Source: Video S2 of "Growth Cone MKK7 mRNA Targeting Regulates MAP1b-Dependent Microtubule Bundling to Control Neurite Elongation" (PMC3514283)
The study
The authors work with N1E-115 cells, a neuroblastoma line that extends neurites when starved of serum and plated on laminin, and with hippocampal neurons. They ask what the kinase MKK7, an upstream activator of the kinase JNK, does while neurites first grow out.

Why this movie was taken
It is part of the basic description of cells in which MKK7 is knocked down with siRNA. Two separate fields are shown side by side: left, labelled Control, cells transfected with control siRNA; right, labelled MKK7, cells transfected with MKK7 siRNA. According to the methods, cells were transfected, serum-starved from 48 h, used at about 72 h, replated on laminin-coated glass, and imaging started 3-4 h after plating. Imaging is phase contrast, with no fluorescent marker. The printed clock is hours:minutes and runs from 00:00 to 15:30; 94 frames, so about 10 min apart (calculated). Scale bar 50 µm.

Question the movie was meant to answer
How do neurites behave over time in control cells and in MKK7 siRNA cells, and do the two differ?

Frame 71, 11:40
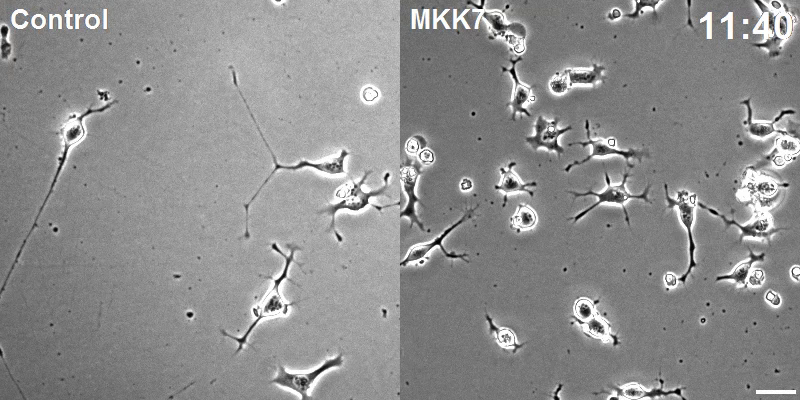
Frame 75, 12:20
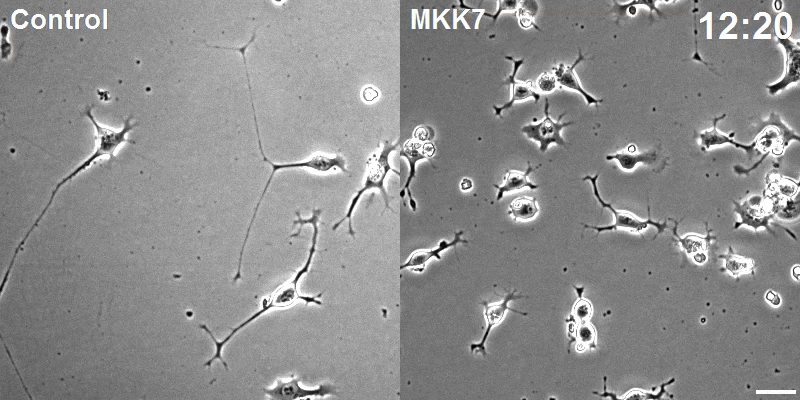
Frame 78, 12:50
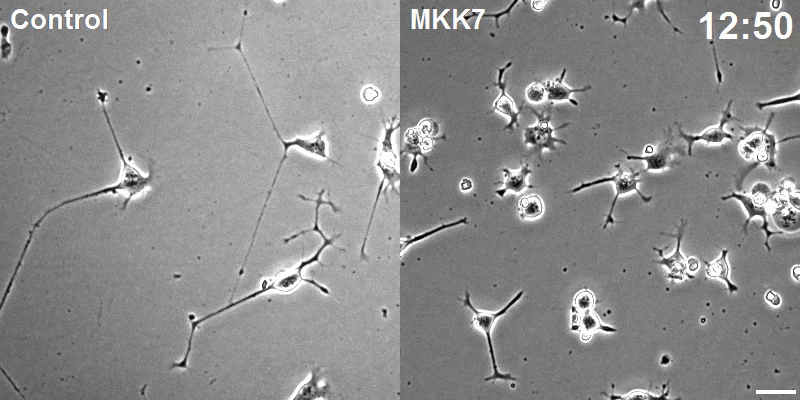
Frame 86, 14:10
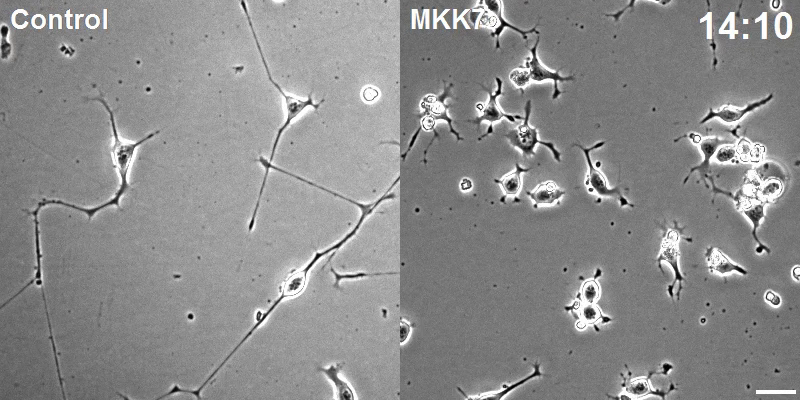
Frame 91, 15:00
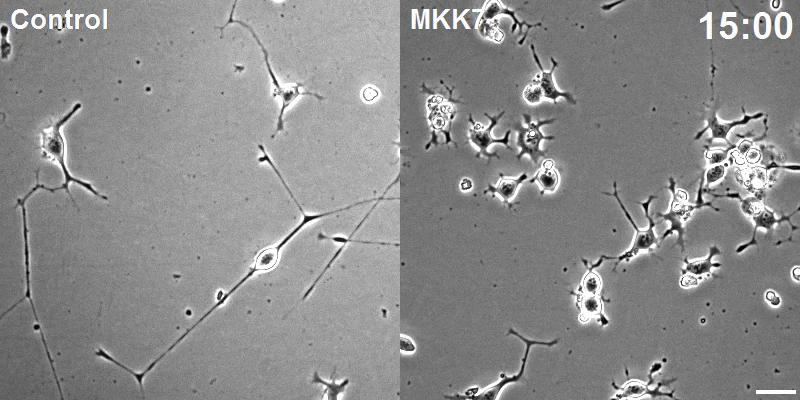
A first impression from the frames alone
A knockdown neurite shrinks to a bulb near the edge, then regrows along nearly the same line. Seen: it enters from 11:20, reaches about 130 µm of visible length by 13:10, is a bulb near the field edge at 13:20, and extends again at 14:10, 15:00 and 15:30 at almost the same lateral position, reaching nearly 150 µm. Many other cells repolarise on new axes. Inference: retraction may leave a track (adhesive remnant, retraction fibre or remodelled laminin) that the regrowing tip follows, or a very thin core may survive so that this is refilling. Either would mean that loss of visible length in the knockdown is not complete loss of the path.

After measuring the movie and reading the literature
Partly retracted neurite re-extends in roughly the same direction
One thin nerve-cell process in the knockdown field pulled back by about half, kept a faint stalk throughout, and grew out again roughly the same way; its path had already swung sideways by about 29 µm beforehand, so nothing shows that it followed a track.

What this movie cannot test comes first. There is one event, in one neurite, with its soma out of view and no marker for membrane, laminin or adhesion. Cause is therefore inferred.

The two outgrowths are real. A thin beaded process enters the top of the MKK7 siRNA field from 11:20, reaches about 127 µm into view at 13:10, is a compact bulb at 13:20, and later extends downward again.

Three corrections follow. First, the bulb lies 60 µm inside the field, not at its edge. About 67 µm, half the visible length, was lost within one 10-minute interval. Filopodia fan out from the stump at 13:30 and it advances from there. Second, there was no single earlier line to return to: while extended, the shaft swung over a 29 µm range at one depth. The regrown path lies 6.4 µm from the last earlier one, well above drift of at most 0.25 px, and crosses the trail of the first growing tip. Third, the last stretch of regrown length is a thin strand meeting a neighbouring cell's process, and its owner is uncertain.

Was a core left? In the vacated distal stretch, no line is seen from 13:20 to 14:00, by a test that finds the 13:10 shaft and a later hair-thin strand. A finer thread is not excluded. Proximally, a faint shaft persists: averaged over 13:20-13:50 it scores 4.0 grey levels at x = 706, above all 25 overlapping groups of earlier frames (maximum 2.15), and stays at x = 705-708 from 12:50 to 15:10. An earlier, cruder measure missed it in four frames, and part of the shaft is under the clock.

The likeliest account is ordinary: a partly retracted neurite regrew from its stump, in a direction set by a stable base and perhaps by the cell ahead. One measurement leans the other way: the regrown path is steadier (4.4 µm range) than the first (28.8 µm), as a track, or tension to the neighbour, would also produce.

Two other edge-entering neurites in this field did not clearly regrow on their line, and none was seen in the scanned parts of S5 and S9. None is a matched control.

The paper reports frequent retraction, without path reuse in the text passages, Fig 4 and Fig S4. Retraction of 10-80 µm in 2-15 min, with regrowth along remnants or in new directions, is already in print (PMC3705140). Only the setting is new, so interest is low.

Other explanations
1. Substrate track: about 8%. For: regrown path steady and within about 6 to 8 µm of several earlier positions. Against: crosses the old tip trail (offsets up to 20 µm), 6.4 µm off the last path, and the old shaft swept 29 µm so some earlier position is always near. No substrate label.

2. Surviving thin core in the lost DISTAL half that refills: about 5%. Against: dip at most 1.7 grey levels where the thin strand later gives 12-16. A thread finer than phase contrast shows is not excluded. Note that a thin PROXIMAL shaft does survive; this is an ordinary stump and lies above, not along, the lost stretch.

3. Detached fragment later joined by a second neurite: about 5%. For: dark material arrives from above at 14:10 (score 38-50). Against: proximal shaft detected throughout.

4. Neighbouring target cell sets direction: possible contributor; the same cell lies ahead both times and a strand meets its process. Untested.

5. Chance: offsets of 5 px or less would occur 13-44% of the time for headings within +/-30 to 10 degrees, 4-8% for +/-60 to 45 (assumed headings, not measured). So if headings were really wide, the match would be less likely by chance.

6. Drift or repeated frames: rejected.

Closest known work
Nearest: PMC3705140 (opened by keyword passages), NG108-15 growth cone collapse. Its introduction, citing Halloran and Kalil 1994 in brain slices, gives 10-80 µm of retraction in 2-15 min, then re-growth along neurite remnants (retraction fibres), a completely new direction, or a combination; it also describes retraction bulbs and fibres. Same: bulb, size and speed (67 µm within 10 min), re-extension. Different: cell line, no MKK7 knockdown, no remnant visible here. Left as new: only one more example, in an MKK7 siRNA field.

PMC5741660 (opened): retraction of 15-20 µm then advance on actin-wave arrival in hippocampal neurites. Different: smaller; waves not identified here.

PMC5312526 (opened): retraction rate about 5-fold up on TACC3 loss. Same: loss of a microtubule regulator destabilises axons; path reuse not in passages read.

PMC5478281 (search abstract only): axon tension and shaft zippering; a lead.

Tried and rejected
Distal residual-thread test with parallel-shift controls: negative, positive controls detected. Drift and repeated-frame checks: clean. Dark-material total across collapse: not interpretable because of the clock, debris and neighbouring cells. Matched second event in S2, S5, S9: none suitable. Searches with little direct return: checks.

